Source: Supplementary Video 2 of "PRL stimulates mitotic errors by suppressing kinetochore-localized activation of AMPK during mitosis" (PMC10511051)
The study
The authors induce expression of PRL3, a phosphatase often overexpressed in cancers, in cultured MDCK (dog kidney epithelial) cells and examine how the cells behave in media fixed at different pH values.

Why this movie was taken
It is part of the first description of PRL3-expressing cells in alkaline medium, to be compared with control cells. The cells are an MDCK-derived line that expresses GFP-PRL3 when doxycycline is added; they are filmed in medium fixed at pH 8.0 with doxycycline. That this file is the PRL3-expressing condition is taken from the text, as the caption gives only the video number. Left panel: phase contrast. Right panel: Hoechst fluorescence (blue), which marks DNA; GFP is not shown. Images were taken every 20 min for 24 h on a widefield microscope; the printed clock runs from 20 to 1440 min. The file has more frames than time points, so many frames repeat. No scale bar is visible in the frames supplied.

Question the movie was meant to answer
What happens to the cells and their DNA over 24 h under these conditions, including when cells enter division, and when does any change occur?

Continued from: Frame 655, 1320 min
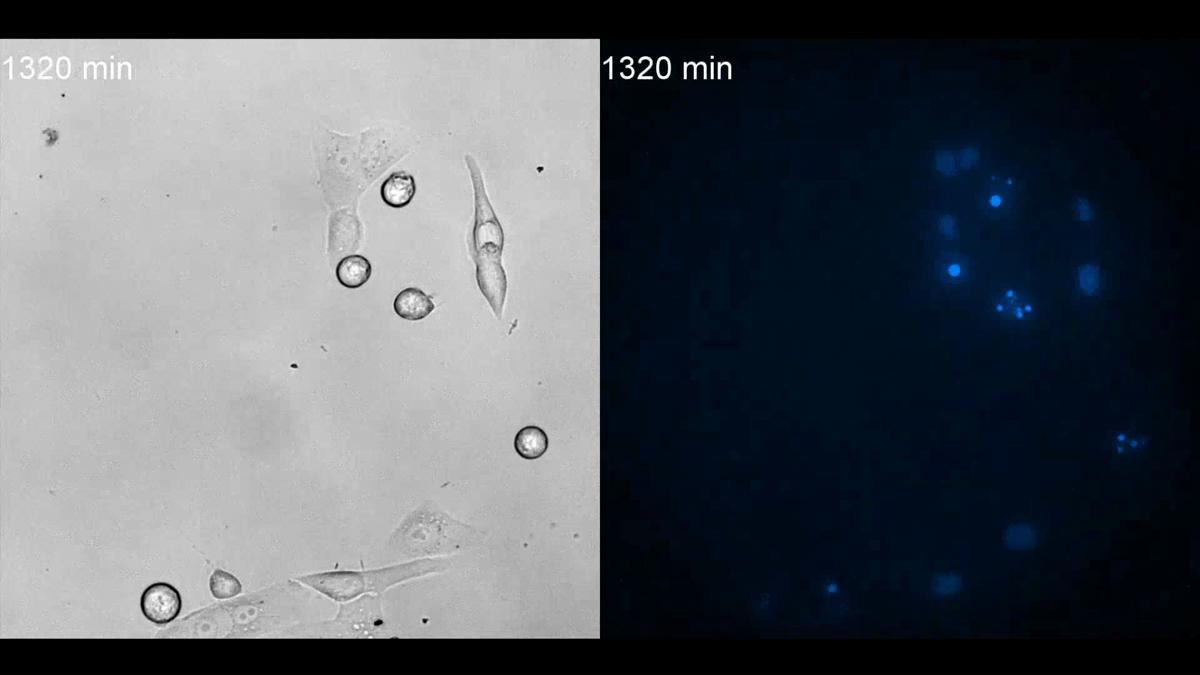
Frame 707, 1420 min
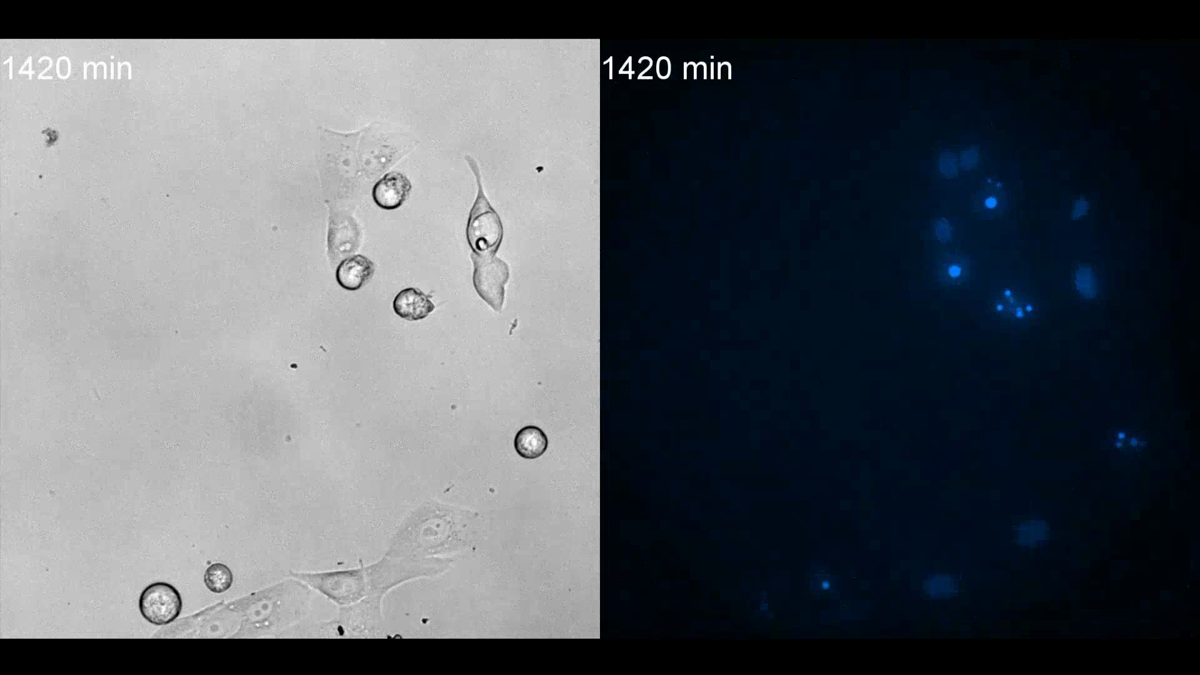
No cell enters mitosis or newly dies in these 100 min; the main change is vacuolation in survivors. The upper right-hand cell's clear space grows into a large oval that bulges the cell outward. Its sharp, smooth border makes a swollen vacuole more likely than a fluid pocket at the contact. A small round body at its lower end gains a strong outline by 1380 min. It has no visible Hoechst signal, so an inner vesicle or protrusion fits better than an engulfed nucleus. The nucleus persists beside the vacuole, while the lower partner pushes out a side lobe from 1400 min. Small clear vacuoles form again near nuclei in the upper left cells after the earlier ones had faded, so individual vacuoles come and go, perhaps from swollen endosomes or lysosomes.

The lower group's flat cell spreads against its spindle neighbour by about 1360 min, and the pair's flat cell joins the spindle cell's other side by about 1400 min, so motility and contact formation persist. The newly dead cell there rounds into a small sphere. Two older upper corpses lose their smooth outlines from 1400 min, probably as swollen membranes fail, though their DNA stays compact.

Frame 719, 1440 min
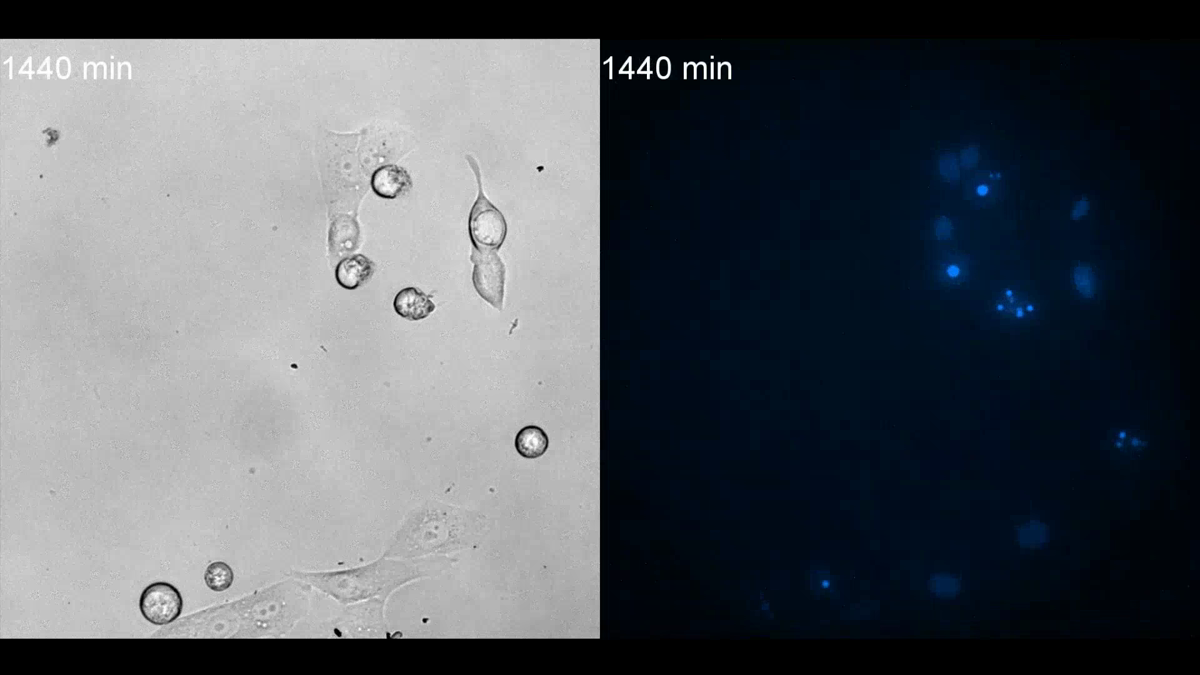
The survivors keep remodelling to the end, with no new mitosis or death. In the upper right-hand cell, the small round body loses its outline within 20 min while the large vacuole persists as a rounder, speckled space. A transient vesicle or protrusion that fused, collapsed or left focus fits this better than an engulfed cell. The nucleus beside it stays unfragmented, and the lower partner withdraws its side lobe. The lower spindle cell flattens and broadens beside its spread neighbour, so it still controls its shape and adhesion. The six corpses keep their collapsed DNA, though one drifts.

Over 24 h, two cells divided normally by 300 min, while the three clear later mitoses, from about 780 min, stalled or divided badly and died. At least one other cell died without visible rounding. Two field-edge cells rounded and flattened again with unreadable DNA, so some later cells may have left mitosis alive. Mitotic entry therefore remained possible, but every later mitosis that can be read failed. Delayed stress from pH 8.0 with PRL3 is a plausible cause; this movie alone cannot separate PRL3 from pH, doxycycline or repeated Hoechst illumination.

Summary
MDCK cells live as adherent, motile islands and divide by rounding up, separating condensed chromosomes and spreading again. At pH 8.0 with doxycycline, they first did this normally: two cells of the upper island divided at 200–240 and 260–300 min, and their daughters flattened and rejoined it. From about 560 min the lower island contracted into dense, tethered bodies, one upper-island cell narrowed by 600 min, and clear, probably vacuolar, spaces became prominent by about 640–700 min.

The upper island's three later mitoses, starting at about 780, 920 and 1020 min, failed. Two cells stayed rounded for roughly 180–200 min without a furrow; the third furrowed near 1100 min with scattered chromosomes. All three blebbed and their DNA collapsed, by about 980, 1120 and 1140 min, fitting apoptosis during or just after failed mitosis. Three cells elsewhere also died, by about 1000, 1160 and 1280 min, the last without visible rounding. Two field-edge cells rounded (about 740–840 and 1040–1100 min) and flattened again, with DNA that could not be read. By 1440 min six corpses kept collapsed DNA, while survivors remained attached, remodelling and in places vacuolated.

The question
The movie answers partly. It shows clearly what happens to the cells: division succeeds until 300 min, contraction begins near 560 min, clear mitotic entry resumes near 780 min but fails wherever the DNA can be read, and deaths run from about 980 to 1280 min. Mitotic rounding precedes DNA fragmentation in the three clear cases: compare intact nuclei at 700 min, condensed chromosomes beside a corpse at 1020 min and collapsed DNA at 1440 min. Death is therefore often, but not always, tied to mitosis. The cause stays open. Few cells were filmed, some DNA is too dim to read, and no GFP signal or death marker is shown. In the paper's companion Hoechst movie, whose condition is not stated here but is probably the control, nuclei roughly double over 24 h (about 22 to 45) without a comparable wave of death. If exposures matched, Hoechst and light alone are an unlikely cause. Strong light can itself prolong mitosis and delay chromosome alignment in other cells (PMC10620154), however, and the two movies cannot separate PRL3 from pH or doxycycline without knowing the companion's condition.

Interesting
1. In the upper island, the three cells that died had not divided earlier, whereas the four early daughters all survived, as did one undivided right-hand cell. Survivors may simply not have reached mitosis again. The tracking is clear, but the explanation is a guess from eight cells. Filming longer with a FUCCI cell-cycle reporter, or blocking mitotic entry with a CDK1 inhibitor, would test this.

2. Late mitotic chromosomes scattered, partly regrouped and scattered again. This could reflect poor spindle attachment, multipolar spindles or loss of sister cohesion. The disorder is clear; its cause is a guess. In CHO cells, PRL3 instead mainly caused incomplete cytokinesis after apparently complete mitosis (PMC8322210), which does not fit the two cells that never furrowed. Faster imaging of tubulin and kinetochores, with an MPS1 inhibitor to remove the checkpoint, would separate these.

3. Contraction and clear spaces arose in cells with interphase nuclei, hours before the deaths, and vacuoles in one survivor grew and then shrank. Alkaline stress, perhaps with PRL3-altered magnesium or lysosomal traffic, might swell endolysosomes and raise tension; in hypotonic stress, late vacuoles in mammalian cells are mostly LAMP-1 positive (PMC11599563). Confidence is high for contraction, moderate for vacuoles and low for mechanism. LAMP1 and dextran labelling, pH sensors, and comparison with phosphatase-dead or CNNM-binding-deficient PRL3 at pH 7.4 and 8.0 would test it.

